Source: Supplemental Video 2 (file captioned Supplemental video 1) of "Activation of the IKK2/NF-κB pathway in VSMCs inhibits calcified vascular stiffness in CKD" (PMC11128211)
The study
The authors delete or activate parts of the IKK2/NF-κB signalling pathway in vascular smooth muscle cells, in culture and in mice with chronic kidney disease, and examine inflammation and calcification.

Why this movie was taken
It is part of a test of the IKK2 knockout, with a matching movie of wild-type cells. Cultured mouse vascular smooth muscle cells lacking IKK2 (CRISPR/Cas9) were transfected with EGFP-p65 (green), which shows where the NF-κB subunit p65 is. They were imaged live on a confocal microscope (40× objective, 488 nm) with TNF-α at 1 µg/mL. The methods give one frame every 5 s for 1 h; this file has 475 frames, fewer than that would give, so exact timing is unsure. Single panel; no clock or scale bar visible.

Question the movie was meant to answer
How is GFP-p65 distributed between nucleus and cytosol in a cell without IKK2 during TNF-α treatment, and does this change over time?

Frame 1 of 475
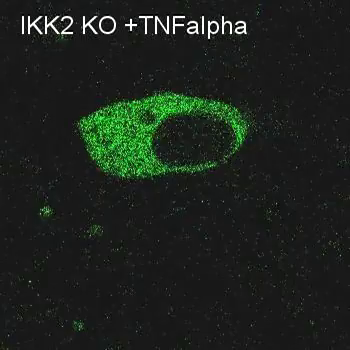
This vascular smooth muscle cell is holding its NF-κB in the cytosol. EGFP-p65 fills the cytoplasm, including the thin rim around the off-centre nucleus, while the nucleus itself is nearly as dark as the cell-free background. The small dark spots in the cytoplasm are probably vesicles or other organelles that exclude the protein.

In other cells, IκB proteins bind p65 dimers, cover their nuclear localization signal and, with nuclear export, keep them cytosolic. TNF-α binding to TNFR1 activates the IKK complex (IKK1, IKK2 and NEMO). IKK2 does most of the phosphorylation of IκBα, which is then ubiquitinated and degraded by the proteasome. The freed p65 is carried in by importins, usually within tens of minutes, and switches on inflammatory genes as well as IκBα, whose resynthesis pulls p65 back out.

This cell lacks IKK2, so the movie asks whether TNF-α can still release p65, perhaps through IKK1. EGFP-p65 is too large to diffuse readily through nuclear pores, so a filling nucleus would indicate active import.

The sharp exclusion now suggests that there is enough endogenous IκB to retain even the transfected p65. One frame cannot separate blocked signalling from a cell that has not yet had time to respond, since unstimulated normal cells generally look like this too.

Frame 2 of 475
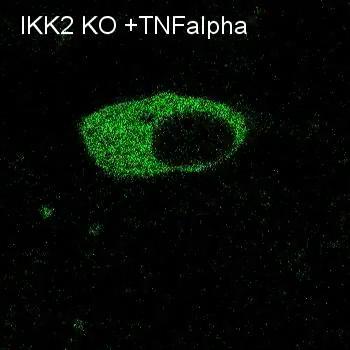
The cell is still retaining its p65 in the cytosol, with no detectable import. EGFP-p65 stops just as sharply at the nuclear envelope, and the nucleus holds only about 4% of the cytosolic signal, some of which is probably blur from cytosol above and below. The nucleus looks darker than before only because the whole background dropped with it, so this is not p65 being exported.

No change is what either explanation predicts here. If frames are about 5 s apart, even a normal cell would barely have had time to activate IKK, let alone degrade IκBα and import p65, so this frame does not yet test the need for IKK2.

The p65-free spot beside the nucleus looks a little smaller and the margin above it slightly higher, but both differences are within the noise of a single frame and say nothing about NF-κB signalling.

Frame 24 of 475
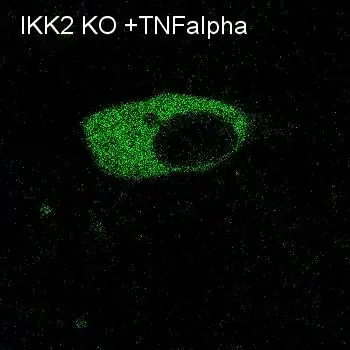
The cell is still keeping p65 in the cytosol, with no net import over roughly two to three minutes of recording. EGFP-p65 remains bright up to the nuclear envelope, and the nucleus stays near background throughout, with no gradual rise. The cytosolic signal has already slipped by about 4%; nothing appears in the nucleus in exchange, so bleaching of the reporter is more likely than redistribution.

This still does not show a block. In TNF-α-treated normal cells, IKK becomes active within minutes, but IκBα loss and obvious p65 entry usually take about 5 to 30 minutes. The reporter also cannot show those early steps: IKK1 could already be phosphorylating some IκBα without visible p65 movement. When TNF-α was added relative to the first frame is not known either.

The p65-free spot beside the nucleus persists, so its earlier apparent shrinkage was no lasting change; it is probably a vacuole. The cell margin above it has smoothed, which is probably minor edge movement.

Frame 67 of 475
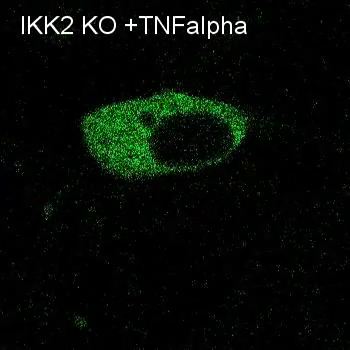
The cell is still holding p65 in the cytosol, now about 5 to 8 minutes into the recording. The nucleus stays near background throughout, with speckle that flickers but does not build up, while EGFP-p65 still ends sharply at the nuclear envelope.

This does not yet separate blocked from normal signalling. In other TNF-α-treated cells IκBα is often falling by now, but p65 entry can lag behind, and the matching cell labelled wild-type also has empty nuclei at this frame. The retention is what weak IκBα phosphorylation without IKK2 predicts, but also what a responding cell looks like before entry begins.

Retention need not mean that p65 is immobile. In other cells, p65–IκBα complexes shuttle through the nucleus and are quickly exported. A nucleus this dark would mean that export and cytosolic retention still outweigh import, so any IκBα lost through IKK1 is too little, so far, to shift the balance.

The p65-free vacuole stays beside the nucleus, and the cell margin shifts only slightly.

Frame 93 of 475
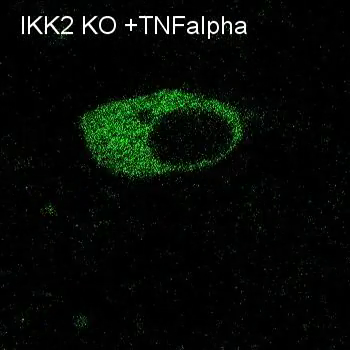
The cell is still keeping its p65 in the cytosol, now roughly 8 to 12 minutes into the recording, and no brief wave of import passed in between. The nucleus stays near background throughout. The cytosolic signal is down by about 8% since the start, but the nucleus gains nothing from it, so the balance between import and export has not visibly moved.

The lack of a response is still weak evidence. In many TNF-α-treated normal cells p65 entry has begun by this time, but in the matching cell labelled wild-type the nuclei are still empty at this frame. Continued exclusion fits IκBα surviving without IKK2, with IKK1 too weak to replace it, but the reporter does not show IκBα itself. A failure of p65 import or of TNF receptor signalling would look the same, and a slow response is still possible.

The cell end nearest the nucleus has become a little rounder, and the cytosolic rim there is more even. This is probably minor edge movement or a small focus shift, not p65 redistribution.

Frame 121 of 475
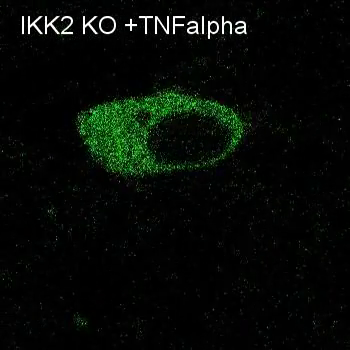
The cell is still retaining its p65 in the cytosol, now roughly 10 to 15 minutes into the recording. The nucleus stays near background at every point in this interval, with no gradual rise or brief pulse, and EGFP-p65 still fills the cytosol up to the nuclear envelope. The weight of evidence shifts a little further toward blocked release, since many TNF-α-treated normal cells would show some nuclear p65 by now, but the unknown time of TNF-α addition and slow responders keep this open.

NF-κB normally also switches on survival genes, and in other cells losing that response can let TNF-α trigger cell death. This cell shows no shrinkage or blebbing, though such death usually takes hours, so its intact shape says little yet.

The vacuole persists beside the nucleus, and the cytosolic rim on one side of the nucleus is slightly thinner, probably from small cell movement or focus drift.

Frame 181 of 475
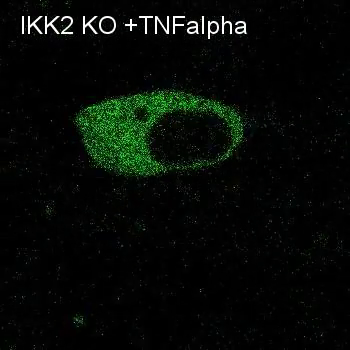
The cell is still retaining its p65 in the cytosol, now roughly 15 to 23 minutes into the recording. The nucleus stays near background throughout the interval, at about 4% of the cytosolic signal, and EGFP-p65 still ends sharply at the nuclear envelope. The cytosol has dimmed by about 13% since the start without any gain in the nucleus, as bleaching would do.

A merely slow response is becoming less likely. The dose of 1 µg/mL is far above the roughly 10 ng/mL that activates NF-κB strongly in many cells, and high doses usually make responses faster and more uniform. The matching cell labelled wild-type shows that this reporter can enter the nucleus under the same treatment: its nuclei have climbed from empty to about a tenth of the cytosolic signal by this frame. IKK1 therefore probably does not release enough p65 here to outweigh retention and export.

The vacuole now looks rounder and is separated from the nucleus by a clearer band of cytosol, while the bulge in the nearby cell margin has flattened. These suggest minor organelle and edge movements in an intact cell, not a p65 response.

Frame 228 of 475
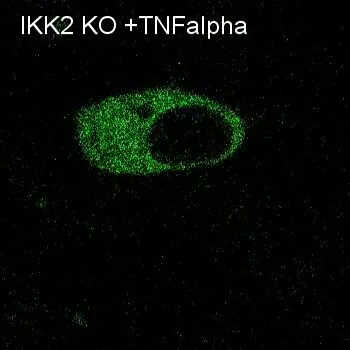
The cell is still keeping its p65 in the cytosol, now roughly 19 to 29 minutes into the recording. The nucleus stays near background at every point in this interval, and EGFP-p65 still ends sharply at the nuclear envelope.

Part-way through the interval the nuclear profile becomes about a tenth larger within a single frame step and stays so, while the bulge above it drops and the haze outside the cell thins. This is a change in the level at which the cell is sliced, not nuclear swelling, and p65 is excluded on both sides of it.

In many TNF-α-treated normal cells, nuclear p65 peaks around now, and in the matching cell labelled wild-type it is still climbing, so continued exclusion further favours blocked release. Another reading is that TNF-α was added well before the first frame and resynthesized IκBα had already cleared p65. The wild-type-labelled cell makes that less likely, because it starts with empty nuclei and fills them only during its recording, although each dish could have been timed differently. If p65 has never entered, this cell would also lack p65-driven resynthesis of IκBα, and its retention would depend mainly on IκB already present.

The vacuole's wider separation from the nucleus did not last, and the pointed cell end has rounded.

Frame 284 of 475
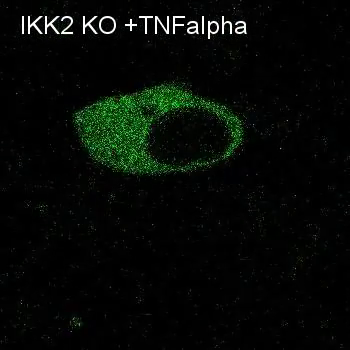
The cell is still retaining its p65 in the cytosol, now roughly 24 to 36 minutes into the recording. The nucleus stays near background throughout the interval, at about 4% of the cytosolic signal, and although the cytosol is about a fifth dimmer than at the start, there is still plenty of reporter to detect if it entered. In the matching cell labelled wild-type, nuclear signal is near its highest at this stage, about a fifth of the cytosolic signal. A delayed response therefore becomes harder to support, and IKK1 still shows no sign of replacing IKK2 in freeing p65.

The movie does have a detection limit. A sustained nuclear rise of about 2% of the cytosolic signal should show over many frames, but a smaller or briefer one could be lost in the noise, and unlabelled endogenous p65 is not seen at all. Blocked bulk import is thus not proof that no NF-κB target gene is switched on.

The cell end away from the nucleus has become pointed again, and the margin beside the vacuole has gradually bulged outward, filled with p65-containing cytosol. The cell is probably still moving its edges, perhaps through actomyosin activity, and this shape change has not altered p65 retention.

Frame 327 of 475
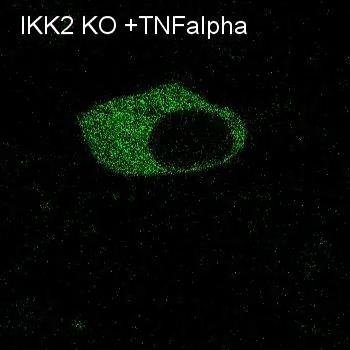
The cell is still retaining its p65 in the cytosol, now roughly 27 to 41 minutes into the recording. The nucleus stays near background throughout the interval, with no brief pulse, and EGFP-p65 still ends sharply at the nuclear envelope. This adds little new evidence beyond making a late response less likely.

IKK1 is presumably still present, and its known division of labour could explain why it does not substitute. In many other cells, IKK1 mainly serves the non-canonical pathway, where it promotes p100 processing and releases RelB–p52 over hours. TNF-α activates that pathway only weakly, and this p65 reporter would not show it.

The bulging margin near the nucleus has drawn into a blunter-sided peak, still filled with p65-containing cytosol, so the cell is probably still adjusting its edge. The vacuole is hardly visible now, though it was clear shortly before; it has probably slipped out of the optical section again.

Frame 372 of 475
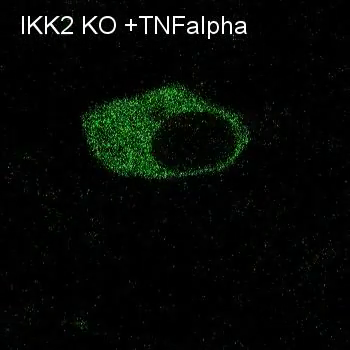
The cell is still retaining its p65 in the cytosol, now roughly 31 to 47 minutes into the recording. The nucleus stays near background throughout the interval, and EGFP-p65 still ends sharply at the nuclear envelope.

In many TNF-α-treated normal cells, resynthesized IκBα is beginning to draw p65 back out around this stage. A cytosolic snapshot this late could therefore also come from a cell that had already responded. The continuous record matters more: no entry was seen at any earlier sampled time, so, unless TNF-α was added long before the first frame, this cell seems to have missed the first wave rather than finished it. That fits IKK2 being needed to release p65, though the movie does not show IκBα itself.

The vacuole came back beside the nucleus within about a minute of fading and is now less distinct, which supports drift through the optical section. The cell end away from the nucleus has become blunter, continuing its small edge movements without any p65 response.

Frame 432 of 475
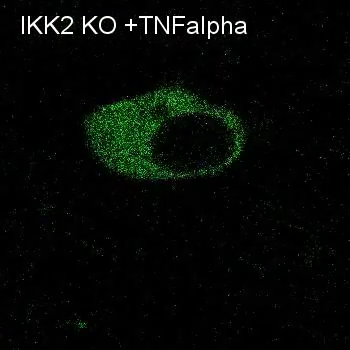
The cell is still retaining its p65 in the cytosol, now roughly 36 to 55 minutes into the recording. The nucleus stays near background throughout the interval, so no late import is apparent. The cytosolic signal has fallen by about 30% since the start, in a steady decline with no matching nuclear gain; bleaching is the likeliest cause, though the movie cannot exclude some loss of the reporter protein.

In other cells, IκBα bound to p65 is far more stable than free IκBα, lasting hours unless IKK marks it for destruction. Without IKK2, the original complexes could therefore plausibly hold p65 out of the nucleus for this whole recording. Transfected p65 can also raise IκBα levels before stimulation, which could dampen a response on its own. The matching cell labelled wild-type does import the reporter, so transfection alone does not prevent entry, but several cells matched for reporter level are needed to separate this effect from loss of IKK2.

The vacuole has become distinct again, and the cell end nearest the nucleus is rounder with a slightly broader cytosolic rim. These are probably small edge and focus changes in an intact cell, not p65 redistribution.

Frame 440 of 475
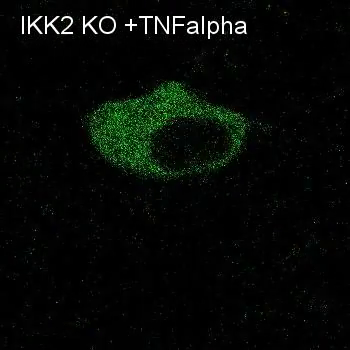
The cell is still retaining its p65 in the cytosol, roughly 37 to 56 minutes into the recording. What changed is probably the level at which the cell is being sliced. Up to the last moment the cell is steady; then, within one frame step, the nuclear profile shrinks by about 16%, the cytosolic rim around it broadens, the margin above it rises further into a peak and the vacuole disappears. A small fluorescent speck far from the cell vanishes at the same time, which points to a focus jump rather than nuclear shrinkage or contraction.

The new plane probably cuts nearer the top or bottom of the nucleus, where nearby cytosol can blur its edge. The slightly speckled interior is therefore not evidence of import, and exclusion at this second level suggests that p65 is kept out of more than one slice of the nucleus.

The earlier peak at this margin differs from this jump: it built up gradually over many minutes and stayed, so slow edge movement remains its likelier cause.

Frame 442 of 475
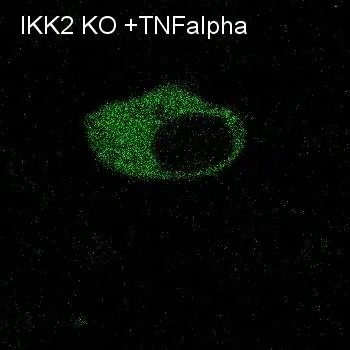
The cell is still keeping p65 in the cytosol, and its apparent shape is returning to what it was before the jump, which supports a change of focus over a real contraction. Within two frame steps, probably 10 to 15 seconds, the nuclear profile widens again, the cytosolic rim beneath it thins and sharpens, the peak flattens, and the vacuole begins to reappear as a faint p65-poor spot. The speck far from the cell also returns, which a change within this cell would not explain.

The recovery therefore passes through several levels of the same cell, and the nucleus stays near background in each. This strengthens the case that p65 is kept out of a good part of the nuclear volume, not just one slice, though the depth covered is unknown. The margin remains raised even with the vacuole back in view, so only the extra height during the jump comes from the other level of the cell.

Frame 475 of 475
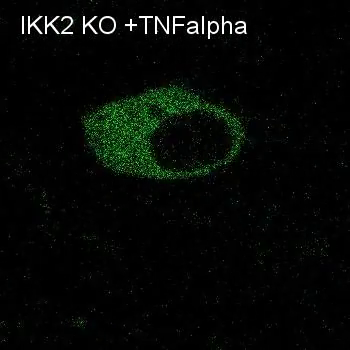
The cell ends the recording, roughly 40 to 60 minutes after the first frame, with its p65 still in the cytosol. Over the last few minutes the nucleus stays near background, at about 4 to 5% of the cytosolic signal, while EGFP-p65 keeps its sharp boundary at the nuclear envelope. The cytosol is about a third dimmer than at the start, with no matching nuclear gain. The vacuole is visible again and the cell keeps much the same outline, so the sudden shape change left no lasting trace, as expected of a focus jump.

Throughout the recording, this cell showed neither a wave of p65 entry nor a gradual rise. In the matching cell labelled wild-type, nuclear p65 rose from nothing to about a fifth of the cytosolic signal and then partly fell back. The simplest explanation is that, without IKK2, too little IκBα is destroyed to free p65, and IKK1 does not make up for it within this time. That mechanism is inferred, because IκBα and IKK activity were not imaged.

This is one cell against one. Its caption and label disagree about genotype, but the companion file disagrees the opposite way, so the files were probably swapped. More cells, and knockout cells that regain import when IKK2 is restored, would tie the retention to IKK2.

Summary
In resting cells generally, IκB proteins and nuclear export keep p65 in the cytosol. TNF-α normally activates IKK, and IKK2 marks IκBα for destruction, freeing p65 to enter the nucleus, usually within 5 to 30 minutes. p65 then induces new IκBα, which helps return it to the cytosol.

In this cell, labelled IKK2 knockout, p65 stayed cytosolic throughout. The nuclear signal was about 4% of the cytosolic signal at the start and stayed at about 3–5% at 8–12 minutes (frame 93), 19–29 minutes (frame 228), 36–55 minutes (frame 432) and 40–60 minutes (frame 475). The ranges reflect the uncertain frame timing. The cytosol dimmed steadily by about a third without any nuclear gain; photobleaching is likely, though reporter loss could contribute. The nuclear profile jumped twice, at frames 200–201 (a lasting enlargement) and 440–442 (a brief shrinkage); both were probably focus changes. The margin above the nucleus bulged slowly from about frame 200 to 310 and stayed raised, probably real edge movement. Too little IκBα destruction would explain the retention, but IκBα was not imaged.

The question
GFP-p65 is overwhelmingly cytosolic, and its distribution does not visibly change: every frame shows the same dark nucleus within a p65-filled cytosol, with no pulse or gradual rise. Frames 200–201 and 440–442 suggest exclusion at more than one focal level.

The companion movie, labelled wild-type, is the control. Its cell also starts with empty nuclei; nuclear signal appears at about frames 97–120 (8–15 minutes), reaches about a fifth of the cytosolic signal near frames 265–285 (22–36 minutes) and falls to about an eighth by the end. Entry there is modest and p65 stays mostly cytosolic, but the same measure finds no such rise in the knockout cell. The descriptive question is therefore answered clearly, for sustained rises above about 2% of the cytosolic signal. The contrast supports a need for IKK2 but is one cell against one, without IκBα measurement, rescue or a stated time of TNF-α addition. Captions and labels disagree in opposite directions in the two files, so they were probably swapped. The need for IKK2 also depends on cell type: it is essential for efficient IκBα degradation in mouse fibroblasts [PMC2828475], whereas IKK1 can compensate in colorectal cells [PMC8883499].

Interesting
1. The cell retains even transfected p65, with almost none in the nucleus. Its IκB capacity may match the reporter, perhaps because p65 raised IκBα expression, or export may be strong. Exclusion is certain; its cause is not. Blocking CRM1-dependent export with leptomycin B would reveal shuttling, and IκBα staining across reporter levels would test capacity.

2. A p65-poor spot persists beside the nucleus but fades and returns, including around the later focus jump. It is probably a vacuole or another organelle moving relative to the optical section. I am fairly sure it excludes p65, but not what it is. Z-stacks with lysosome, Golgi and endosome markers would identify it.

3. The cell shows no blebbing or sustained shrinkage under high TNF-α, although fibroblasts lacking IKK2 are more prone to TNF-induced death [PMC2828475]. It may retain other protection, or the recording may be too short. I am confident of the intact outline, but not of longer survival. Caspase and membrane-integrity reporters over 24 hours, in both genotypes, would test this.

